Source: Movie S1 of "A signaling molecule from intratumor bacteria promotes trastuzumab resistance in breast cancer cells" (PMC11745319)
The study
The authors treat cultured human breast cancer cells with 3oc, a quorum-sensing molecule released by Pseudomonas aeruginosa, and test how it affects the response to the anti-ErbB2 drug trastuzumab and the receptors and signalling involved, including the TGF-β type II receptor (TβRII).

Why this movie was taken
It is a sample recording for a single-molecule assay that estimates how many tagged receptors sit in each fluorescent spot. According to the methods, MCF7 cells expressing TβRII tagged with EGFP were serum-starved, left untreated or stimulated for 5 min with 3oc or TGF-β, then fixed and imaged by total internal reflection fluorescence (488 nm laser), which shows the plasma membrane. The caption does not say which treatment this movie shows. Single greyscale panel; bright spots are TβRII-EGFP. Movies were taken at 10 frames per second for 300 frames, about 30 s (this file has 299). Scale bar 10 µm.

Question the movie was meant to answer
How does the fluorescence of individual TβRII-EGFP spots behave over time under continuous illumination, and what can that say about the number of receptors per spot?

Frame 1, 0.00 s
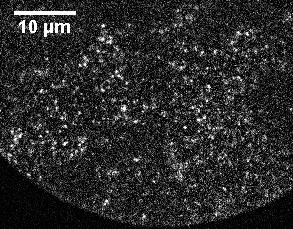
TβRII is a single-pass serine/threonine kinase receptor. In other work it sits in the plasma membrane as monomers or dimers; TGF-β binds it and brings in TβRI, which TβRII phosphorylates to start SMAD signalling. How many TβRII copies share one complex is therefore a readout of receptor assembly, and the study asks whether 3oc changes it. Each receptor here carries one EGFP, and each EGFP should bleach irreversibly in a single step, so counting the downward steps in a spot estimates its tagged receptors. That count is a minimum, because untagged endogenous TβRII and immature EGFP stay dark.

The MCF7 cell is fixed, so its receptors no longer signal or traffic and should not assemble during the movie; later changes should mainly reflect EGFP photophysics. Immobility is an assumption, though: in other cells, formaldehyde alone left most of one membrane receptor mobile unless glutaraldehyde was added (PMC5051640). At the start, TβRII-EGFP lies in many discrete puncta scattered across the basal membrane. Some are isolated and diffraction-sized, while others crowd into patches and small ring-like groups, perhaps around membrane structures or endocytic sites just beneath the surface. Brightness varies, which could mean different copy numbers, but also uneven evanescent excitation or unresolved neighbours, and the brightest spots are clipped, so one frame cannot give stoichiometry. The smooth curved boundary is probably the edge of the illuminated field rather than the cell margin. The treatment is unknown.

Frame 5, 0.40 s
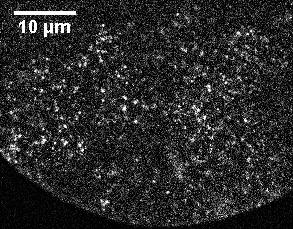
The receptors hold their places while their EGFP tags flicker. Several TβRII-EGFP puncta, and the denser patches near the left edge of the field, recur at the same sites in successive frames. This is what fixation should produce, since TβRII in a living membrane would typically diffuse noticeably within 0.4 s.

Other spots fade or brighten from one frame to the next, with no clear loss of overall signal. Some sites gain light, which is unlikely to be receptor recruitment in a fixed cell. EGFP blinking and photon noise probably explain most of this, because a single EGFP emits few photons in 100 ms. A few initially bright puncta near the lower edge are now faint, but only sustained darkness would distinguish bleaching from a dark state. No bleaching step can be counted yet.

The ring-like outlines noted earlier shift as their members flicker, but the same crowded sites recur over these frames. The grouping of receptors is therefore probably real, although the ring shape is not established.

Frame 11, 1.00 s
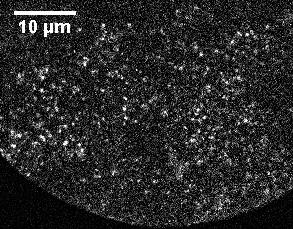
The fixed TβRII complexes stay put and most of their EGFP tags still emit after a second of illumination, so the population has not yet bleached appreciably. Sites in the dense patch near the left edge return in frame after frame. Some dim for a single frame and then recover, which rules out bleaching of the whole spot and fits photon noise or brief EGFP dark states.

One bright punctum near the lower edge behaves differently: it holds until about 0.6 s, then drops and stays faint through 1.0 s. It may have lost one or more EGFPs, but a few dim frames cannot exclude a longer dark state, nor give a copy number.

The receptors are also unevenly distributed. A spot-poor zone persists below the middle of the cell surface, between the left and right patches. TβRII may be sparse there, or the membrane may sit farther from the coverslip, where the evanescent field excites EGFP weakly.

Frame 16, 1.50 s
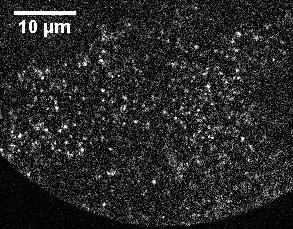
The TβRII-EGFP complexes still hold their sites, and individual tags switch between bright and dim, while the population shows a first slight loss: about 6% fewer spots stand out per frame at 1.5 s than at the start. This could be the first bleaching, tags settling into dark states, or both. In the left-hand patch, one isolated punctum stays lit at the same place in every frame. A neighbour to its left holds for several frames and then dims at 1.5 s. That could be the start of a bleaching step, but one dim frame cannot separate it from a dark state or noise.

Higher in the patch, a site that was faint at 1.0 s lights up at 1.1 s and is bright again at 1.5 s. Near the lower edge, a faint site also regains signal. Fixed receptors should not be joining these spots, so EGFP is probably returning from dark states. If the lower site is the one that dropped after 0.6 s, that drop was not complete bleaching.

A short elongated feature in the patch also persists. It contains at least two emitting sites about 1.1 µm apart, so it is a row of separate complexes. Counting its steps as one spot would overestimate receptors per complex.

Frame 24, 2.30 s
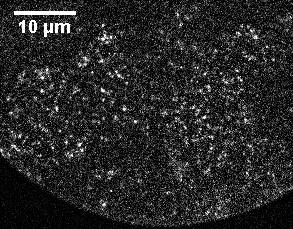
The fixed TβRII complexes keep their sites while their EGFP tags fluctuate, and the population is now slowly losing signal, with about 10% fewer distinct spots per frame than at the start. The clearest single event is low in the cell: a bright, isolated punctum holds an even plateau from the start to about 1.9 s, then falls to background within about two frames and stays dark to 2.3 s. A single abrupt fall to background is what one remaining EGFP should give when it bleaches. The brightest pixels are clipped on the plateau, however, and the darkness is still too short to exclude blinking.

A punctum near the lower edge behaves differently. It is weak at 1.9 s but bright again from 2.0 to 2.3 s, so it retained at least one functional EGFP.

In the left patch, the punctum described as always lit persists through 2.2 s and then weakens at 2.3 s, which is too recent to call a step. Higher up, a group of spots under 2 µm across recurs throughout, although its brightest parts shift. This is probably several closely packed receptor complexes flickering independently. Whether a membrane structure holds them together remains unknown.

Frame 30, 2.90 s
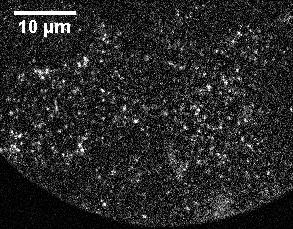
The fixed TβRII complexes keep their sites to 2.9 s. EGFP flicker dominates any one spot, but the population keeps thinning slowly, with about 13% fewer distinct spots per frame than at the start. One punctum on the left patch's inner side, toward the middle of the cell, peaks at 2.8 s and dims by 2.9 s. That brief rise and fall is probably photon noise or blinking, so its peak brightness is a poor measure of copy number. The lower-edge punctum weakens around 2.6 s and recovers by 2.8 s, so it still carries working EGFP.

The elongated feature in the patch recurs throughout, supporting closely spaced complexes or receptors along a narrow membrane structure. An arc of spots low in the patch also keeps its rough shape while its members flicker. Such receptor groupings are real, though their cause is unknown.

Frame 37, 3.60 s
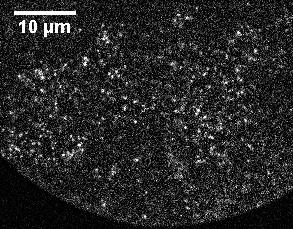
The fixed TβRII complexes still hold their sites, and the elongated group in the left patch now gives a good candidate for lost EGFP signal. Its lower site is strong and steady until 3.2 s, drops to roughly half its level at 3.3 s and stays reduced through 3.6 s. Its upper site also weakens over the same moments, so the whole group nearly disappears at 3.4 and 3.5 s. A fall to an intermediate level could mean one of at least two tags has bleached, but blinking could do the same over 0.3 s. Two tags within one diffraction-limited site need not belong to one complex.

The arc low in the patch and the lower-edge punctum still emit at 3.6 s. Across the cell, however, about 14% fewer distinct spots stand out per frame than at the start, so gradual bleaching is under way.

Receptor spots also recur along an oblique border at the upper left, clearest at 3.5 s, with few beyond it. This is probably the cell's real margin, where TβRII may be concentrated or the membrane may lie closer to the coverslip.

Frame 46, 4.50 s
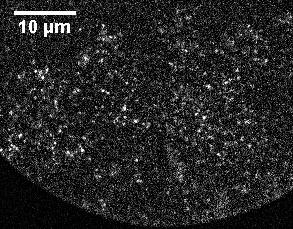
The fixed TβRII complexes stay anchored, and their EGFP tags show both reversible switching and slow loss: by 4.5 s about 19% fewer distinct spots stand out per frame than at the start. In the right-hand patch, one punctum occupies the same site throughout, faint at 3.6 s but clearer later. Nearby sites flicker separately: one weakens around 3.8 to 3.9 s, then shines again at 4.0 and 4.4 s. These look like distinct complexes whose tags are blinking or near the noise limit, so summing them would inflate the receptor count.

The elongated group in the left patch splits into two behaviours. Its upper site recovers and is bright by 4.5 s, so its dimming was reversible. Its lower site fluctuates but mostly stays at about half its earlier level or less, more than a second after its drop. Bleaching of part of the lower site's EGFP therefore remains plausible.

Receptor spots keep recurring along the upper-left border, supporting a real cell margin. A bright point outside the illuminated field at 4.2 s lasts one frame and is probably a detector event, a reason not to score single-frame flashes as receptors.

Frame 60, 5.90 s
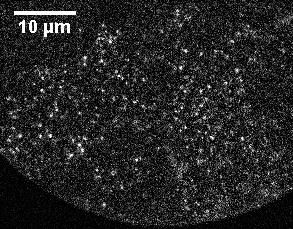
The fixed TβRII complexes keep their positions, and two processes now run together: reversible EGFP fluctuation in single spots, and steady loss across the cell. By 5.9 s about 22% fewer distinct spots stand out per frame than at the start. The elongated group in the left patch weakens at 5.4 s, recovers by 5.7 s, and repeatedly resolves into a short chain of dots. This strengthens the case for several adjacent receptor complexes emitting independently, although what aligns them is unknown.

Near the upper-left cell border, one punctum often splits into two spots less than about 1 µm apart, beside a third that also persists. Analysing such close pairs as one spot would inflate the receptors per complex.

Some sites now lose signal abruptly. A faint one near the middle of the cell stops emitting at about 4.8 s and stays dark. In the left patch, an isolated punctum keeps its plateau to 5.5 s and then falls to background within about two frames. A bright complex nearby, toward the middle of the cell, also drops at about 5.1 s, but it still flashes afterwards, so that loss is not final. A plateau followed by a sharp fall to darkness fits bleaching of the last working tag, though a long dark state remains possible.

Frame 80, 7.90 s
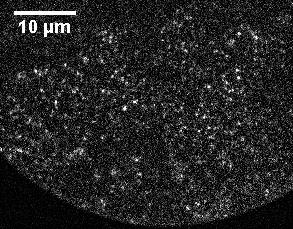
The fixed TβRII complexes remain in place, and lasting EGFP loss now adds up: at 7.9 s about 29% fewer distinct spots stand out per frame than at the start, although single spots still switch reversibly. On the inner side of the left patch, one isolated punctum emits at every sampled moment from 5.9 to 7.9 s. Continuous output of this kind makes a better baseline for step counting than most of its flickering neighbours, although its brightness still varies.

The arc low in the patch loses one of its brightest members, which falls from its full level to background at about 6.0 s and stays dark for nearly two seconds. Its neighbour less than 1 µm away keeps emitting, which argues against a focus change and makes bleaching of the lost member likely.

Near the middle of the cell, a bright complex is almost dark from about 6.0 to 6.6 s, then emits again from 6.7 s, though more weakly than in the first seconds. Recovery from an EGFP dark state is likely, which means spots dark for only half a second or so should not be scored as bleached.

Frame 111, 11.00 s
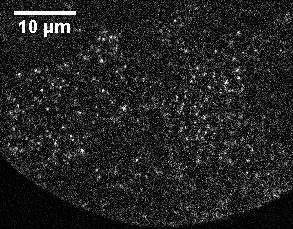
The fixed TβRII complexes hold their sites to 11.0 s, and their EGFP tags now behave in three distinguishable ways. Some emit almost continuously: an isolated punctum at the upper edge of the spot-poor zone and another within it appear at every sampled moment, with varying brightness. A spot less than 1 µm from a third steady punctum, in the left patch, comes and goes, so two neighbouring complexes probably emit independently there.

A second group falls dark. At the lower side of the spot-poor zone, a complex that had been lit goes dark at about 8.6 s and does not return by 11.0 s, which makes it a reasonable bleaching candidate. Another, up and to the right of the first punctum, weakens after 8.4 s and is dark from about 10.0 s.

Others fluctuate strongly without ending: a site below and to the right of the first punctum is dim at 8.9 s, bright from 9.4 to 10.5 s and faint at 11.0 s. Dark-state recovery is likely, so step counts need whole traces. Across the cell, about 37% fewer distinct spots stand out per frame than at the start, so bleaching is clear in the population even where single spots are ambiguous.

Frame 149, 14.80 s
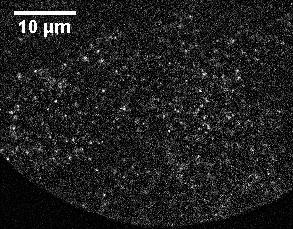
The fixed TβRII complexes hold their sites, but some that had emitted steadily now go dark, which is the behaviour a bleaching assay needs. The punctum inside the spot-poor zone, one of the two steady ones noted at 11.0 s, weakens slightly and then falls to background at about 14.0 s. Its fall after a long plateau fits bleaching of its last working EGFP. It was also dark once early in the movie, from about 1.5 to 2.7 s, and came back, so 0.8 s of darkness is not yet decisive.

Low in the left patch, one punctum holds its level to 14.6 s and is at background by 14.8 s. A bright member of the low arc drops at about 12.3 s to roughly half its level and stays there, so it may have lost some of its tags and kept others. The punctum at the upper edge of the spot-poor zone weakens around 11.6 to 12.3 s and recovers, so it retains working EGFP. Another on the left patch's inner side persists throughout.

The left patch is sparser at 14.8 s because bleaching is cumulative: across the cell only about half as many distinct spots stand out per frame as at the start.

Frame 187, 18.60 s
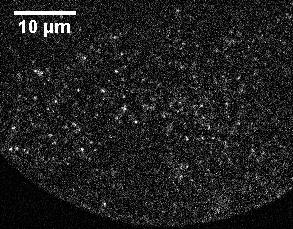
The fixed TβRII complexes hold their sites, and neighbours close together now have different fates, as expected if each EGFP bleaches at random. Near the upper-left cell border, two puncta under 3 µm apart are both bright at 14.8 and 15.4 s. The inner one drops abruptly at about 15.9 s to a faint residue through 18.6 s, while its partner keeps emitting, though more weakly. A focus change should have dimmed both, so bleaching is likely for the inner receptor spot, though a long dark state remains possible and its copy number is unknown. In the left patch, another punctum falls from its plateau to background at about 15.7 s and stays dark.

Other complexes retain working EGFP. The isolated punctum on the inner side of the left patch emits throughout. A spot at the border of the spot-poor zone re-emits at 15.4 s and again by 17.3 and 18.6 s. It lies about 6 µm from the punctum that ended inside that zone, which itself remains dark for over four seconds, so bleaching there now looks likely.

The right-hand patch shows fewer distinct puncta, and across the cell about 58% fewer stand out per frame than at the start, as gradual bleaching predicts.

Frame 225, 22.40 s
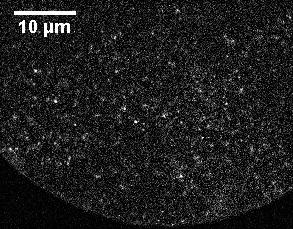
The fixed TβRII complexes keep their sites, and some long-lived EGFP signals now end. The isolated punctum on the inner side of the left patch, steady since the start of the movie, shines through 19.9 s and then collapses within one frame, at 20.0 s, to a weak residue that fades over the next second or so. Twenty seconds of plateau followed by an abrupt, lasting fall makes this one of the best bleaching events so far. The residue could be a second, dimmer emitter at or beside the site, so the spot should not be scored as a single tag; the clipped plateau could also hide an earlier step.

A spot low in the patch also goes dark at about 19.9 s and stays dark. Meanwhile, a punctum higher in the patch emits throughout and is especially bright at 22.4 s, arguing against a focus change. In the row near the left edge, one member emits almost throughout while others vanish and re-emit, so those losses are reversible. The left patch has fewer distinct puncta at 21.8 and 22.4 s, and across the cell about 64% fewer stand out than at the start: gradual bleaching continues beneath the flicker.

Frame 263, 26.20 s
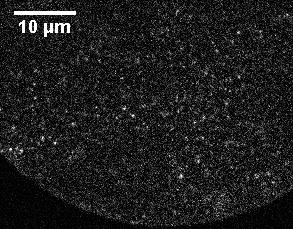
The fixed TβRII complexes still hold their sites, and both lasting signal loss and reversible EGFP switching continue, with about 70% fewer distinct spots per frame than at the start. In the upper part of the left patch, one isolated punctum emits on a plateau from 22.4 s until 25.8 s, then falls to background in a single frame at 25.9 s. An abrupt drop from a plateau fits bleaching of its last working tag, but the dark period is too recent to exclude blinking. A punctum above and to its left is strong at 22.4 s and dimmer in some later frames, but over the interval it keeps its level, so no lost tag is indicated.

Recovery still warns against early scoring. A spot low in the patch is lit at 24.3 s, dark at 24.9 and 25.6 s, and bright again at 26.2 s. Below the middle of the cell, a punctum that has emitted throughout brightens by more than half at about 25.5 s, as if a dark tag in it or an unresolved neighbour had switched on. Working EGFP therefore persists this late, so the film would not capture every complex's final step, and counts from incomplete traces would be too low.

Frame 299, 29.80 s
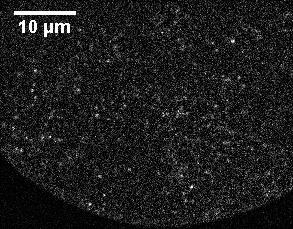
The fixed TβRII complexes end the recording at the same sites, with reversible EGFP switching on top of extensive bleaching: only about a quarter as many distinct spots stand out per frame as at the start. The punctum below the middle of the cell that brightened near 25.5 s emits to the end, but by 28.5 s it has returned to the level it held before. The extra emitter has probably gone dark again, whether by blinking or bleaching, so the site need not have lost the tags it had all along. A complex up and to its right dims from about 27.6 s, flashes once at 28.0 s, then is nearly dark to the end, too briefly to separate bleaching from a dark state.

Other receptor sites gain signal late. Near the upper right, a site that had been emitting throughout brightens further and is strongest at 29.8 s. A spot in the lower left, dark near 26.2 s, emits again from about 27 s. Near the lower edge, a site dark since about 24 s re-emits from about 28.4 s, and another is seen only in the last four frames. EGFP recovery from dark states is the likeliest cause, although movement of an incompletely fixed receptor cannot be excluded for the last.

A minority of complexes therefore outlast the 30 s film, leaving their final steps unseen. Receptor number would need full-rate traces pooled over many isolated spots; this film alone establishes neither a population of monomers or dimers nor a treatment effect.

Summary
TβRII is the TGF-β receptor subunit that binds ligand and phosphorylates TβRI. In these fixed MCF7 cells it no longer signals or traffics, so EGFP loss can report how many tagged receptors share a complex. At 0 s many TβRII-EGFP puncta, some crowded, occupied the basal membrane. The population then thinned continuously: distinct spots per frame fell by about 22% by 5.9 s, half by 14.8 s and three quarters by 29.8 s. The pattern stayed in register and just as sharp, so bleaching rather than drift or defocus explains the decline. Reversible EGFP dark states and noise ran on top of it. Individual complexes ended abruptly at different times, including about 2.0, 5.6, 14.0, 20.0 and 25.9 s, while neighbours went on. The "lower-edge" signals came from different sites: one faded after about 6 s, another about 1.4 µm away first lit at about 13 s.

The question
The movie answers this largely for behaviour and only partly for number. TβRII-EGFP puncta stay in place, flicker, and then mostly fall abruptly and lastingly to background, as expected of independently bleaching EGFP. Of 236 bright, well-separated sites, about 150 were dark for at least the last 2 s and 38 still emitted at the end. Dark periods of 2 s or more were occasionally followed by recovery, in roughly one case in thirteen. Several spots held one plateau and then lost it within one or two frames, as one remaining EGFP would; others passed through intermediate levels, as several tags or close neighbours would. The number of irreversible downward steps gives the minimum number of tagged receptors in a spot, but clipping of the brightest spots, blinking, crowding and sites still lit at 29.8 s bias it. Monomer and dimer fractions therefore need unclipped traces from many isolated spots and cells, and no treatment effect can be inferred.

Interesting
First, TβRII recurs in compact groups from 0 s onward. Receptors may gather at clathrin-coated pits, caveolae or membrane folds. I am fairly sure the groups are real, but unsure of their cause. Co-imaging clathrin and caveolin, with a plain membrane marker as control, would test it.

Second, some sites light late. One near the lower edge is dark for 13 s and then emits on and off; another appears only in the last 0.4 s. EGFP dark-state recovery is likely, but formaldehyde alone can leave membrane receptors mobile (PMC5051640). The few isolated spots that lasted the film shifted by only about 60 nm or less, so those receptors at least were immobile. Tracking under stronger fixation, plus a monomeric EGFP control, would separate these. That control would also test whether EGFP's own weak tendency to dimerise (reported for GFP, PMC6471090) adds to the spots.

Third, TβRII spots are about four times sparser below the middle of the cell than in the patches, and almost absent beyond the upper-left border. This may reflect receptor density, membrane height or the cell margin; confidence is low. A membrane dye imaged in the same evanescent field, alongside interference reflection microscopy, would distinguish them.

